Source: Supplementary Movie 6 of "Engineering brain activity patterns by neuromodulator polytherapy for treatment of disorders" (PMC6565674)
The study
The authors use fast light-sheet imaging of zebrafish larvae to map activity across the brain in scn1lab mutants, a model of Dravet syndrome (a genetic epilepsy), and in their siblings, and to test how drugs alter it.

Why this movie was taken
It is the second example of a sibling control (same age, wild-type or heterozygous for scn1lab s552), for comparison with homozygous mutants given the same light stimulus. Larvae are 5 days old, held in agarose, neither anaesthetised nor paralysed. Neurons throughout the brain express the calcium sensor GCaMP5G (brighter when calcium rises). One z-plane is shown as a single panel: the greyscale image with colour on top. In the paper's matching figure, colour marks supervoxels (roughly single neurons) with a significant fluorescence change (∆F/F); the colour bar here has no numbers. The movie begins at the light stimulus: two 500 ms white pulses 1 s apart. Brain volumes were recorded at 20 Hz, but the interval between movie frames is not given. No clock or scale bar.

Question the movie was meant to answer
Does neural calcium activity in a sibling control change after the light pulses, and if so where, when and for how long?

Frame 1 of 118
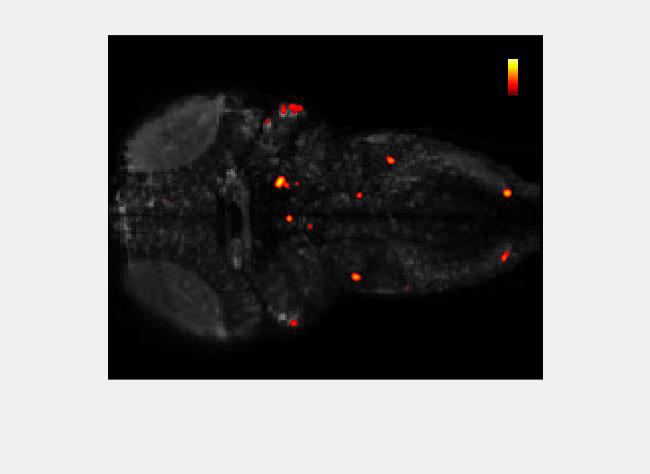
This is the brain of a 5-day-old zebrafish sibling control, with at least one working copy of scn1lab, which encodes a voltage-gated sodium channel that helps neurons fire. In mammals, loss of the related Nav1.1 weakens inhibitory interneurons especially, so this fish should still hold excitation in check. The forebrain lies between the two eyes and midbrain-level tissue behind them; the brain then narrows sharply, probably near the midbrain-hindbrain boundary, before the hindbrain tapers toward the spinal cord. Light normally excites the retina, whose ganglion cells drive the tectum and pretectum; these recruit hindbrain premotor neurons, and the larva may try to swim. Spiking opens calcium channels and GCaMP5G brightens, rising and decaying more slowly than the spikes, so each signal outlasts the firing. The experiment asks how far the flashes spread activity and how soon it subsides.

At stimulus onset the network is sparsely active. About a dozen isolated spots have significant ∆F/F, the strongest just off the midline behind the transverse band and ahead of the narrowing, so in midbrain or front hindbrain. Others lie in the hindbrain, on both sides near the spinal cord, and in lateral clusters behind the eyes, possibly cranial sensory ganglia. The forebrain is almost silent. This scatter probably reflects ongoing spontaneous firing, but without pre-stimulus frames an early light response cannot be excluded.

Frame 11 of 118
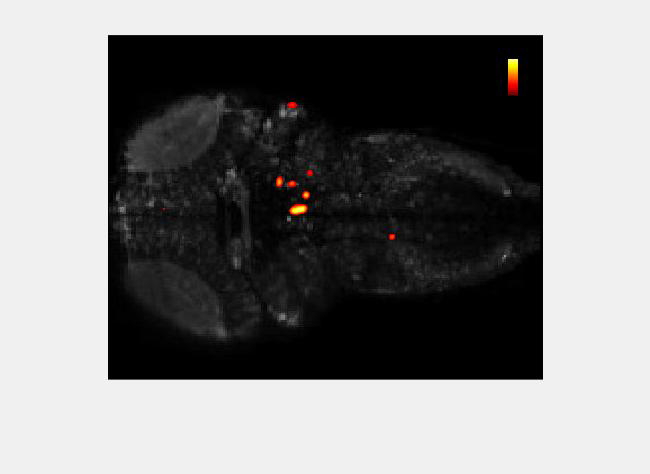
The sibling brain produces a brief, patchy rise in activity soon after stimulus onset and then contains it. By frames 3-4, significant ∆F/F has spread to one eye, the front of the forebrain, the tissue around the transverse band and both lateral hindbrain margins; most of this is gone at frame 5. An early visual and premotor response is plausible, with inhibition and adaptation probably limiting its spread. However, many of these signals lie along tissue edges, and this unparalysed larva could have twitched, so small movements may contribute. The single-eye signal is not proof of a retinal response either, since the flash itself could add light there.

Near-midline cells behind the transverse band outlast the rise, but different members lead in turn, one strongest at frames 3-5 and another on the opposite side at 7-10, which suggests local, shifting firing rather than one sustained discharge. Near the spinal cord, the stronger side drops out abruptly at frame 7 and the other leaves only a trace, and by frame 11 only a few cells remain significantly active, mostly in the midline group. No brain-wide synchronous discharge has appeared.

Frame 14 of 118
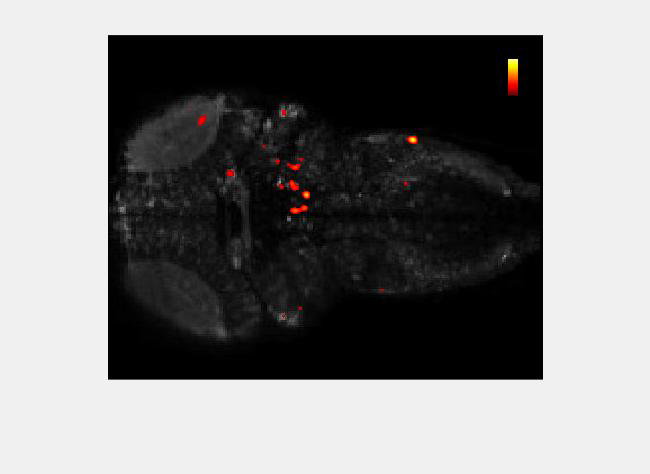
The sibling brain sustains a small, one-sided group of active neurons while other sites flicker, with no progressive spread. The near-midline group behind the transverse band stays on throughout. Its strongest member weakens by frame 14, while a close neighbour holds steadier, consistent with firing that slows in some cells and continues in others. Additional cells form a chain toward the lateral cluster at frame 12, mostly drop out at 13, and partly return more weakly at 14. The mirror-image cells stay nearly silent, so this looks like lateralised local activity. In other larvae, anterior hindbrain circuits that bias turning can be active on one side at a time, but these cells' identity is uncertain.

A spot at one hindbrain margin peaks at frame 13 and persists at 14, though its edge position leaves motion possible. The same-side eye signal appears at 12 and 14 but not 13; because zebrafish retinal axons cross, it does not readily explain the active chain.

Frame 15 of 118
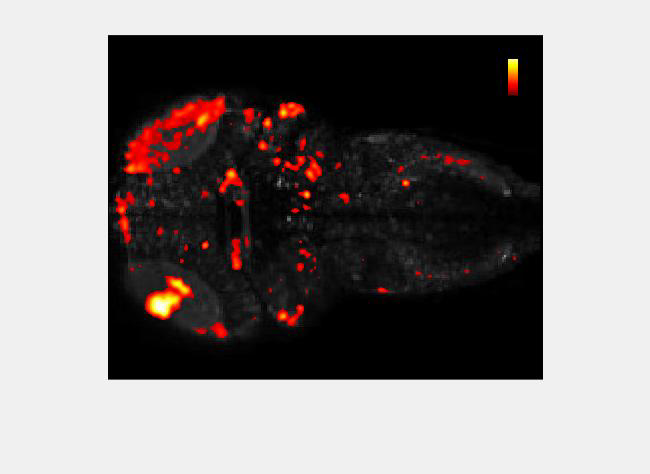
The sibling brain enters a second, wider rise, recruiting many sites on both sides within one frame. The lateral clusters brighten on both sides, both ends of the transverse band and scattered forebrain cells become significant, and the previously quiet mirror-image cells behind the band now respond weakly. The original side still dominates, while its cells nearest the midline weaken, so this is not simply the earlier group spreading. Near-simultaneous onset fits a shared sensory or motor drive. In the study's two mutant movies the first large rise also begins at about frame 14-15, which makes a shared, stimulus-timed drive likelier than a chance swim attempt. The other sibling has its first large rise at frame 3, so that timing is not universal, and without a frame interval no flash can be assigned.

The eyes need caution: one lights along its outer part, the other in a compact, intense patch. Eye rotation, body movement or flash light could produce this without retinal firing, and the signal at the forebrain's front edge may also be movement. Activity in the hindbrain toward the spinal cord stays sparse, and the strong marginal spot has gone, so the rise is broad but not brain-wide, unlike a generalised seizure.

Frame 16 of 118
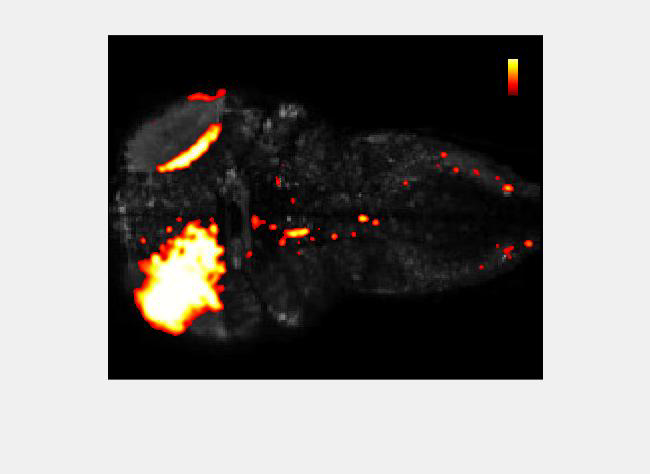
The sibling brain swaps the broad second rise for a different, more concentrated pattern within one frame, probably as the larva attempts a swim or rotates its eyes. The lateral clusters, the far end of the transverse band and the front forebrain all lose significance together. GCaMP5G usually fades over hundreds of milliseconds, so unless frames are widely spaced, motion now accounts for more of frame 15's rise than I allowed. In other larvae held in agarose, eye saccades and turning swim attempts are coordinated (PMC5608914), but the anatomy shown beneath is one unchanging picture, so movement itself cannot be seen.

One eye shows signal mainly along its inner margin, as expected if it shifted. The opposite eye and adjacent forebrain share one saturated area ending abruptly at a straight line, which coincides with a straight cut across both eyes in the anatomical image, so that edge probably comes from imaging and says nothing about the circuit.

Behind the band, the formerly dominant cells are nearly silent, while a short row beside the midline on the other side becomes active, and small spots appear on both sides near the spinal cord. A motor command switching sides could do this, but so could tissue shift. Most of the midbrain and hindbrain stays quiet, arguing against generalised seizure.

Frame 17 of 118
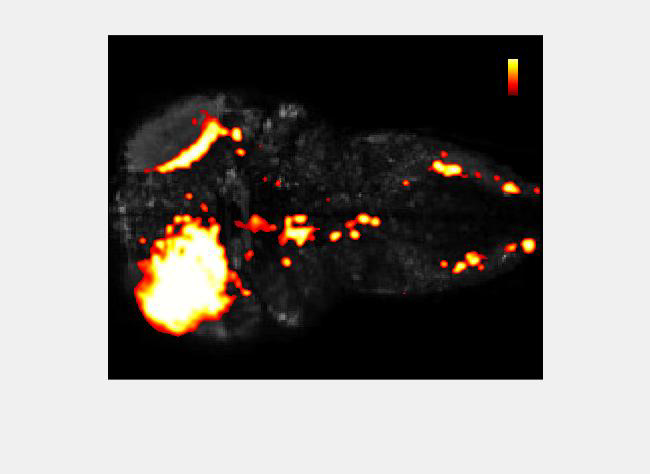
The sibling brain is building up activity at the sites that appeared one frame ago, so frame 16 looks more like the start of a different pattern than simply the collapse of the second rise. The short row beside the midline behind the transverse band thickens into a cluster, spots farther back along the midline strengthen, and groups near the spinal cord enlarge on both sides. Growth at the same sites fits GCaMP5G accumulating during repeated firing. The cluster lies ahead of the brain's narrowing, in midbrain or front hindbrain, and the spots behind it lie at the narrowing itself. In other larvae, brainstem neurons that project to the spinal cord help drive swimming, so a motor command is plausible, though these cells are not identified.

Movement remains a strong alternative: one eye keeps its inner-margin signal, and the marginal hindbrain groups lie along tissue edges. The saturated eye-forebrain area also expands slightly past its former straight boundary, so that line did not limit the tissue that could light up, but this does not establish neural firing. Most midbrain and lateral hindbrain tissue stays quiet, so activity remains confined rather than generalised.

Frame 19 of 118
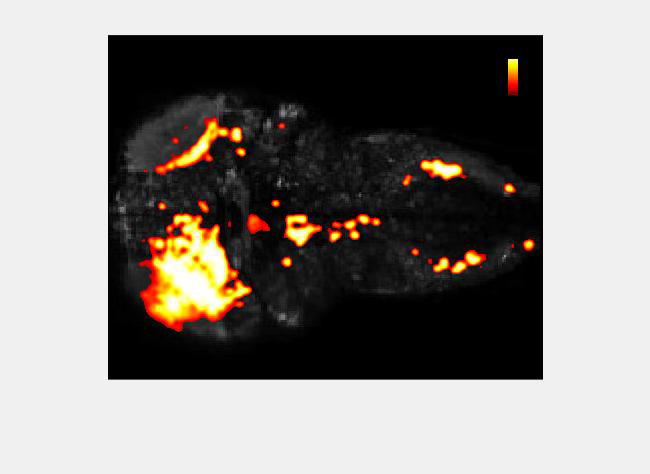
The sibling brain now holds its brainstem activity rather than expanding it, while the signal around the eyes starts to subside. The near-midline cluster behind the transverse band and the spots behind it keep their positions and strength, so the build-up seen at frame 17 has levelled off. Continued firing or slow GCaMP5G decay would explain this, and a brief twitch alone would not, although a lasting shift in posture could.

The marginal hindbrain groups lengthen forward on both sides as the spots nearest the spinal cord shrink. This could be a change in which motor-related cells are active, or tissue settling along its edges.

The saturated eye-forebrain area retreats from its outer border and becomes mottled, and the opposite eye's inner-margin signal thins. Fading calcium or an eye drifting back would both fit this gradual decline. The weak patch just behind the transverse band also contracts, and most midbrain tissue stays quiet.

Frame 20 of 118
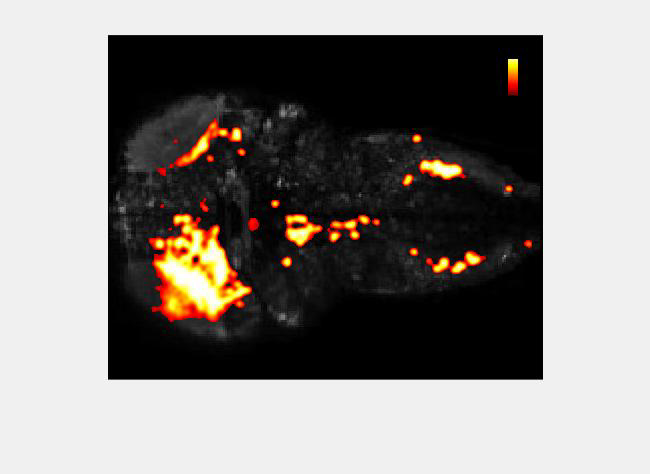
The sibling's eye and forebrain signal keeps subsiding while the brainstem activity holds, so the two regions are on different time courses. The saturated eye-forebrain area loses its outer rim and small forebrain outliers, though its core is still at the top of the scale. The opposite eye's inner-margin strip thins, and the patch behind the transverse band shrinks to a weak spot. This steady retreat from the edges fits either fading calcium or an eye drifting back to rest.

The near-midline cluster and the spots behind it barely change. Continued firing could maintain them, but if frames are closely spaced, slow GCaMP5G decay would look the same, and a saturated display could hide a small decline. A sustained posture shift also remains possible.

The marginal hindbrain groups persist as the spots nearest the spinal cord weaken further. One new spot at the hindbrain's outer edge is too isolated to count as recruitment, and nothing suggests spread toward a generalised discharge.

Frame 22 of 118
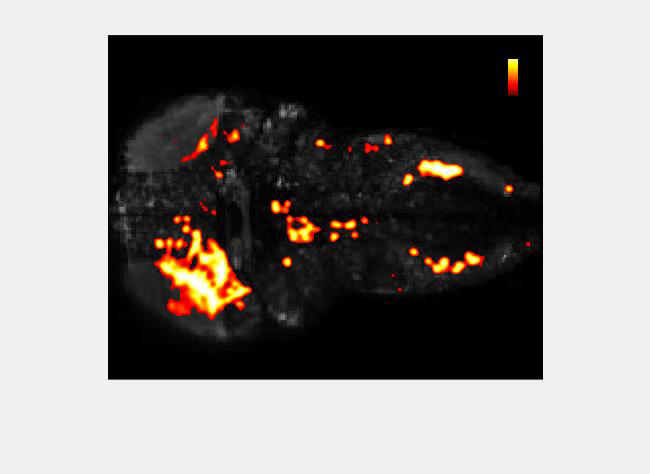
The sibling's near-midline activity is starting to wane, while a few cells elsewhere become active. The main cluster behind the transverse band stays joined but loses about a tenth of its area and more of its brightness by frame 22, and the chain behind it shortens and breaks into single cells, so the earlier plateau was probably firing that has now slowed, with GCaMP5G decaying behind it. The marginal groups near the spinal cord hardly change, which means the active sites are not decaying in step.

Across the midline from the cluster, one active spot grows into a small group over two frames. That is the side that led before frame 16, so activity may be shifting back, though only a few cells are involved. Along the same side's outer hindbrain, one faint spot becomes a broken row, which could be sensory or motor-related firing or an edge shift.

The eye-forebrain area keeps eroding, the opposite eye's strip narrows, and the patch behind the band disappears. Overall, activity is subsiding with scattered local recruitment, not spreading.

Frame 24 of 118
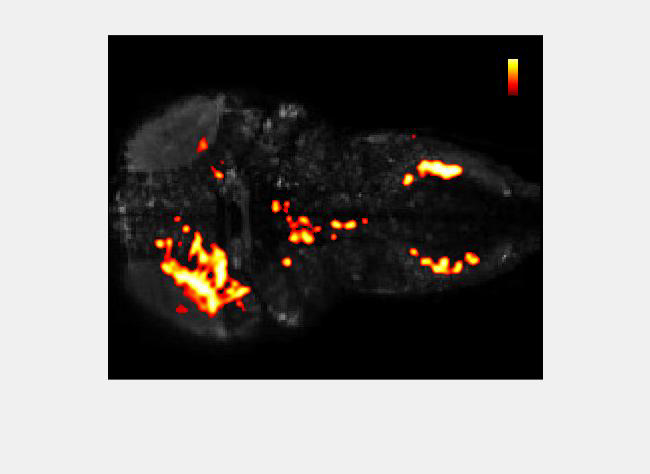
The sibling brain is now mainly winding down, with almost no new recruitment. Sites shrink or dim in place and the weakest drop out first, as expected if firing has slowed and pumps are clearing calcium from the neurons while GCaMP5G releases it. The near-midline cluster behind the transverse band dims and starts to separate into cells, and the chain behind it loses members, but their strongest cells stay lit, so some firing may continue.

The small group across the midline also weakens instead of growing, so my suggestion that activity was shifting back to that side is not supported. The outer hindbrain row vanishes within two frames, so it was a brief event, neural or from motion.

Both marginal groups hold their size and brightness against this decline, through sustained firing, a lasting edge shift or display saturation. The eye-forebrain area erodes to a branching core and the opposite eye's strip to one spot, still compatible with calcium decay or an eye drifting back.

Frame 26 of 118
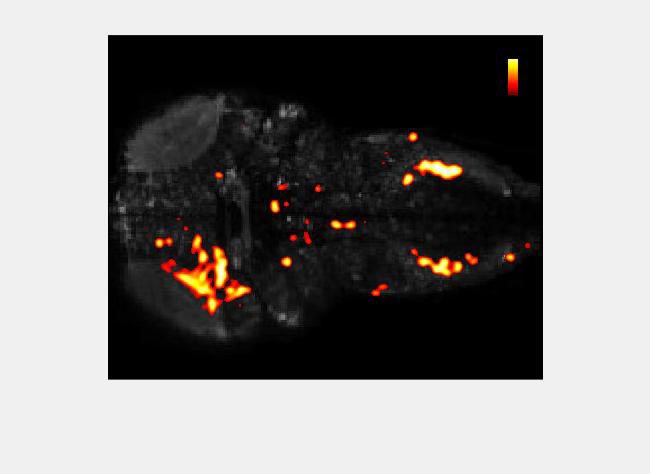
The sibling's main near-midline cluster behind the transverse band has nearly gone silent. Its brightest pair, still strong at frame 25, shrinks to faint remnants by frame 26, so sustained firing there, which I allowed two frames ago, has probably stopped, with calcium clearance dropping the cells below significance. The midline pair just behind it, the lone cell to its side and one cell across the midline all remain bright. Such different time courses among close neighbours fit cell-by-cell differences in firing or calcium load better than one shared posture shift.

A few weak sites appear on both sides of the hindbrain, including a short row at the outer edge and spots near the spinal cord. They are too scattered to indicate a new wave, and those at edges could reflect motion. The marginal groups run against the decline: one holds its size while the group on the saturated eye's side enlarges by about a quarter, so drive to those cells may still be rising, unless tissue edges are shifting. The opposite eye loses its last signal, and the eye-forebrain area keeps eroding. Activity is still subsiding overall without generalising.

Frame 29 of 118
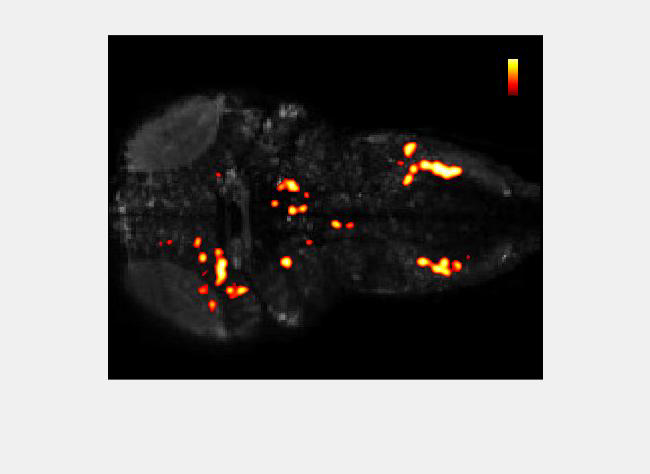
The sibling brain starts a new local episode of firing while its earlier response keeps fading. Behind the transverse band, cells on the side that led before frame 16 build up step by step: a weak site at frame 26 becomes a bright cluster by 29, and a pair nearer the midline appears at 28 and strengthens. The old cluster across the midline is almost silent. This revives the shift between sides that I dropped at frame 24. In other larvae, front hindbrain populations on the two sides are active in antiphase, with anatomy suggesting mutual inhibition (PMC4841782). That could operate here, though these cells are unidentified and may lie in the midbrain. The first cell on this side dims as its neighbours brighten and the lone cell opposite stays bright, so tissue shift is a poor explanation.

The eye-forebrain area breaks into separate remnants, most sharply at frame 29, and the midline pair weakens. A patch beside one marginal hindbrain group appears abruptly at 29, so motion is possible there. Recruitment remains local, without seizure-like spread.

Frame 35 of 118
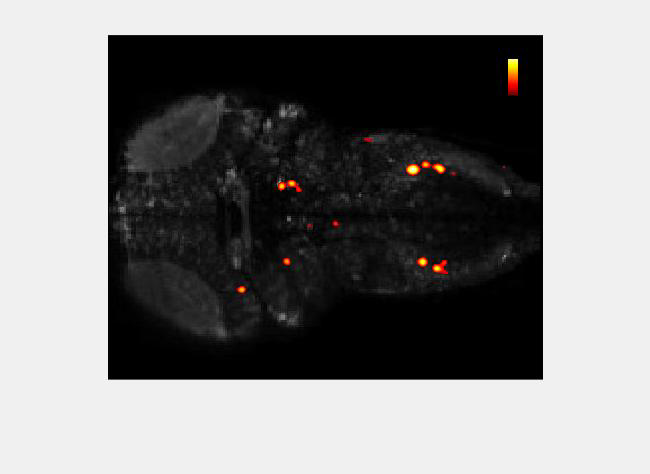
The sibling brain winds down almost everywhere, and the local episode behind the transverse band ends without spreading into the hindbrain. Firing there probably stops cell by cell: the pair nearer the midline falls sharply after frame 32 and is gone by 35, while its lateral neighbours stay bright through 34 and then shrink abruptly. The opposite side does not take over, since its lone cell only dims, so one shift between sides remains but no repeating alternation.

The eye-forebrain remnants shrink in place to one spot just behind the eye. That favours fading calcium over an eye sliding back, though earlier movement could still have started the signal.

The patch beside one marginal hindbrain group vanishes by frame 31, too brief to count as recruitment. Both marginal groups, the longest-lasting signals, now break into smaller spots, as expected from calcium clearance or slow relaxation of posture. Scattered weak sites at 33-35 do not persist, so activity returns toward sparse levels without seizure-like spread.

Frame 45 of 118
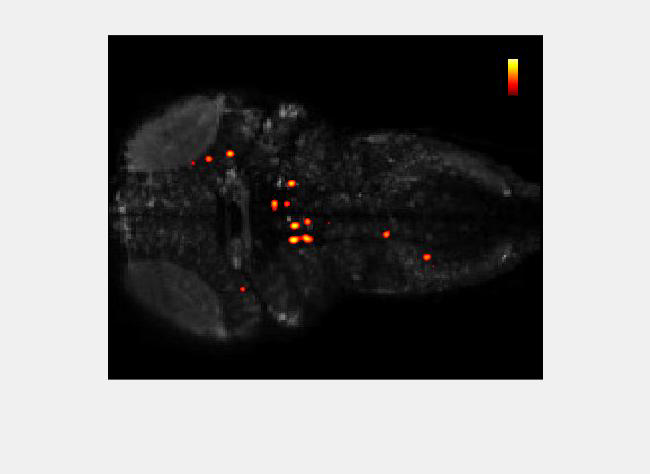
The sibling brain, which seemed to be settling, starts a new local episode behind the transverse band, so the wind-down at frame 35 was only a pause. By frame 37, cells on both sides of the midline are active together. Their near-joined cluster then breaks into separate cells, and by frame 45 the strongest activity has drifted to the side opposite the frame-29 episode. Shared excitatory input or spontaneous firing could do this. Both sides staying active together weakens my suggestion of alternation by mutual inhibition.

Farther back, frame 43 brings an abrupt second event: an oblique row lights on one side of the hindbrain while the opposite marginal group enlarges. Both last through 44, but at 45 only two spots of the row remain and that long-lasting marginal group is gone. A brief swim command is possible, but such a fast reset also suggests movement along tissue edges. The near-midline cells barely change through it, so a whole-brain shift is unlikely.

A scatter of weak sites crosses one eye and the forebrain beside it at frame 39 alone, and a short row returns beside that eye at 44-45. Brief eye rotation is the simplest reading. No seizure-like spread appears.

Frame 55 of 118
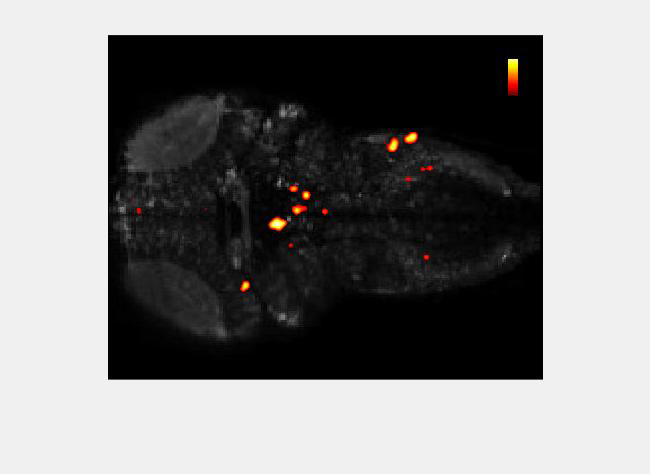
The sibling brain hands its activity from one small set of neurons to another behind the transverse band, without enlarging the active area. The cells that led at frame 45 fade one by one through frame 48. At frame 49 a site just off the midline and slightly nearer the band switches on, and it is strongest at 50-52. This is the place that led at frames 3-6, so the same cells have probably been recruited again. It shrinks at 53 and regrows by 55, which suggests a second burst of firing on top of calcium decay. From about frame 51 an oblique row reaches from this site across the midline, so cells on both sides are again active together. Local excitation or a shared input could recruit them, but their connections are unknown.

A weak site behind the eye, left over from the earlier eye-forebrain signal, brightens abruptly at frame 51 and stays on, probably through renewed firing. At one hindbrain margin, bright spots flash at 48, 51 and 55 and are absent at 49-50 and 52-53; a twitch is at least as likely as neural firing. The spots beside the other eye fade by 48. This late turnover looks more like spontaneous activity than a sustained light response, and nothing resembles a seizure.

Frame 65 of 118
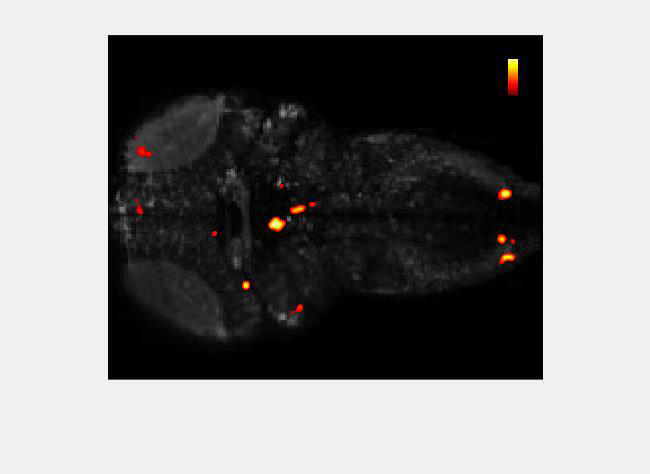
The sibling brain does not hold its leading site active over this interval; it lets it fall silent and then fires it again. The near-midline site behind the transverse band is strong through frame 57, reduced to a weaker neighbouring spot at 58 and gone by 59; it returns in the same place at 64 and is strong at 65 with part of its oblique row. Between these bursts other nearby cells take over, on both sides at frame 60, then dwindle to a single spot by 63. Recurrence of the site with part of its row suggests a loosely coupled group reactivated by shared input or local excitation, with adaptation perhaps imposing the pause.

The spot behind the eye stays on throughout, consistent with repeated firing, though slow baseline drift is possible. A short forebrain row at 57 is fleeting. Near the spinal cord, the site that was bright at frames 1-6 reactivates at 60, dims and recovers, and the other side joins by 63 and strengthens by 65. This could be motor-related firing, but these edge sites, like the weak eye signal at 65, could also reflect movement. Activity remains sparse, without seizure-like spread.

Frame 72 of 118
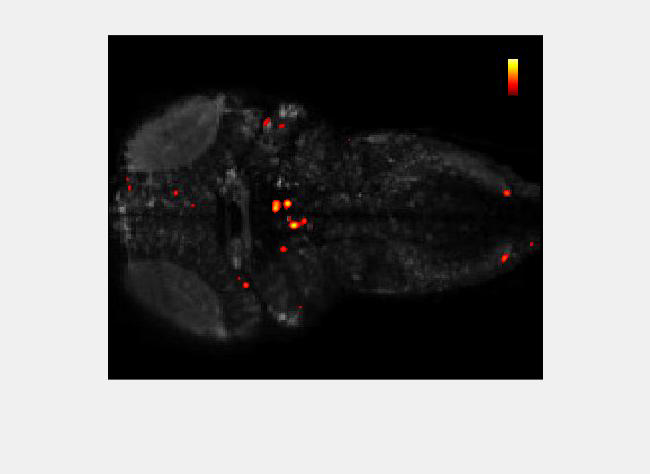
The sibling brain passes activity to another set of neurons behind the transverse band, as the recurring lead site falls silent again between frames 66 and 68. Weak cells slightly farther back appear by 69, and at 70 they form a midline cluster with a curved row on the lead site's side. That row fades by 71-72 while two cells across the midline strengthen, so the balance shifts sides through overlapping activity. Shared input or local excitation with adaptation could do this, without strict alternation by mutual inhibition.

One lateral cluster strengthens to frame 69, then weakens, possibly a brief sensory response. The spot behind the opposite eye dims to 69 and rebrightens abruptly at 70, making repeated firing likelier than the slow drift I allowed. At the hindbrain margin on the active lateral cluster's side, signal appears at 67, changes position and vanishes by 72, which favours movement over stable firing. The sites near the spinal cord weaken on both sides by 71, perhaps as motor drive or posture relaxes. Activity remains local, without seizure-like spread.

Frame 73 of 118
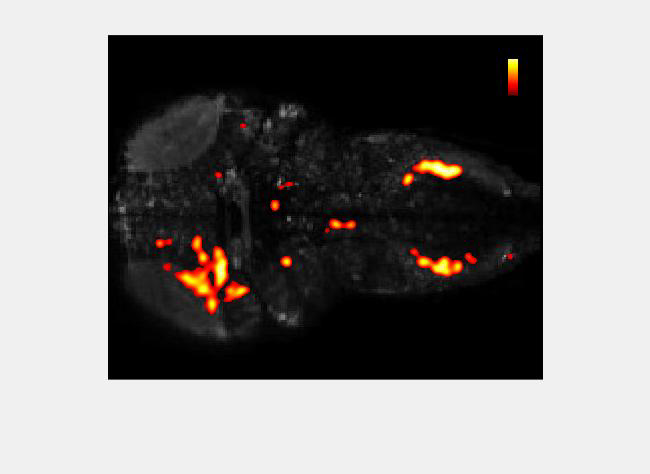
The sibling brain does nothing new here: the recording has jumped back in time. Frame 73 reproduces frame 27 site for site. The branching eye-forebrain remnant, the paired marginal groups, the midline pair, the lone cell and the weak spots near the transverse band all have the same places and outlines, only drawn slightly dimmer. Every site of frame 72, including the near-midline cells and the spots near the spinal cord, changes at once. Living neurons could repeat a motor pattern, but not each isolated cell and each stage of calcium decay together, so the abrupt rise is a splice in the film and gives no evidence of a second movement, swim attempt or response.

The real record therefore ends at frame 72, with a sparsely active brain: small groups taking turns behind the transverse band, weak sites near the spinal cord, and no seizure-like spread. Whether a later motor event followed cannot be known from this movie.

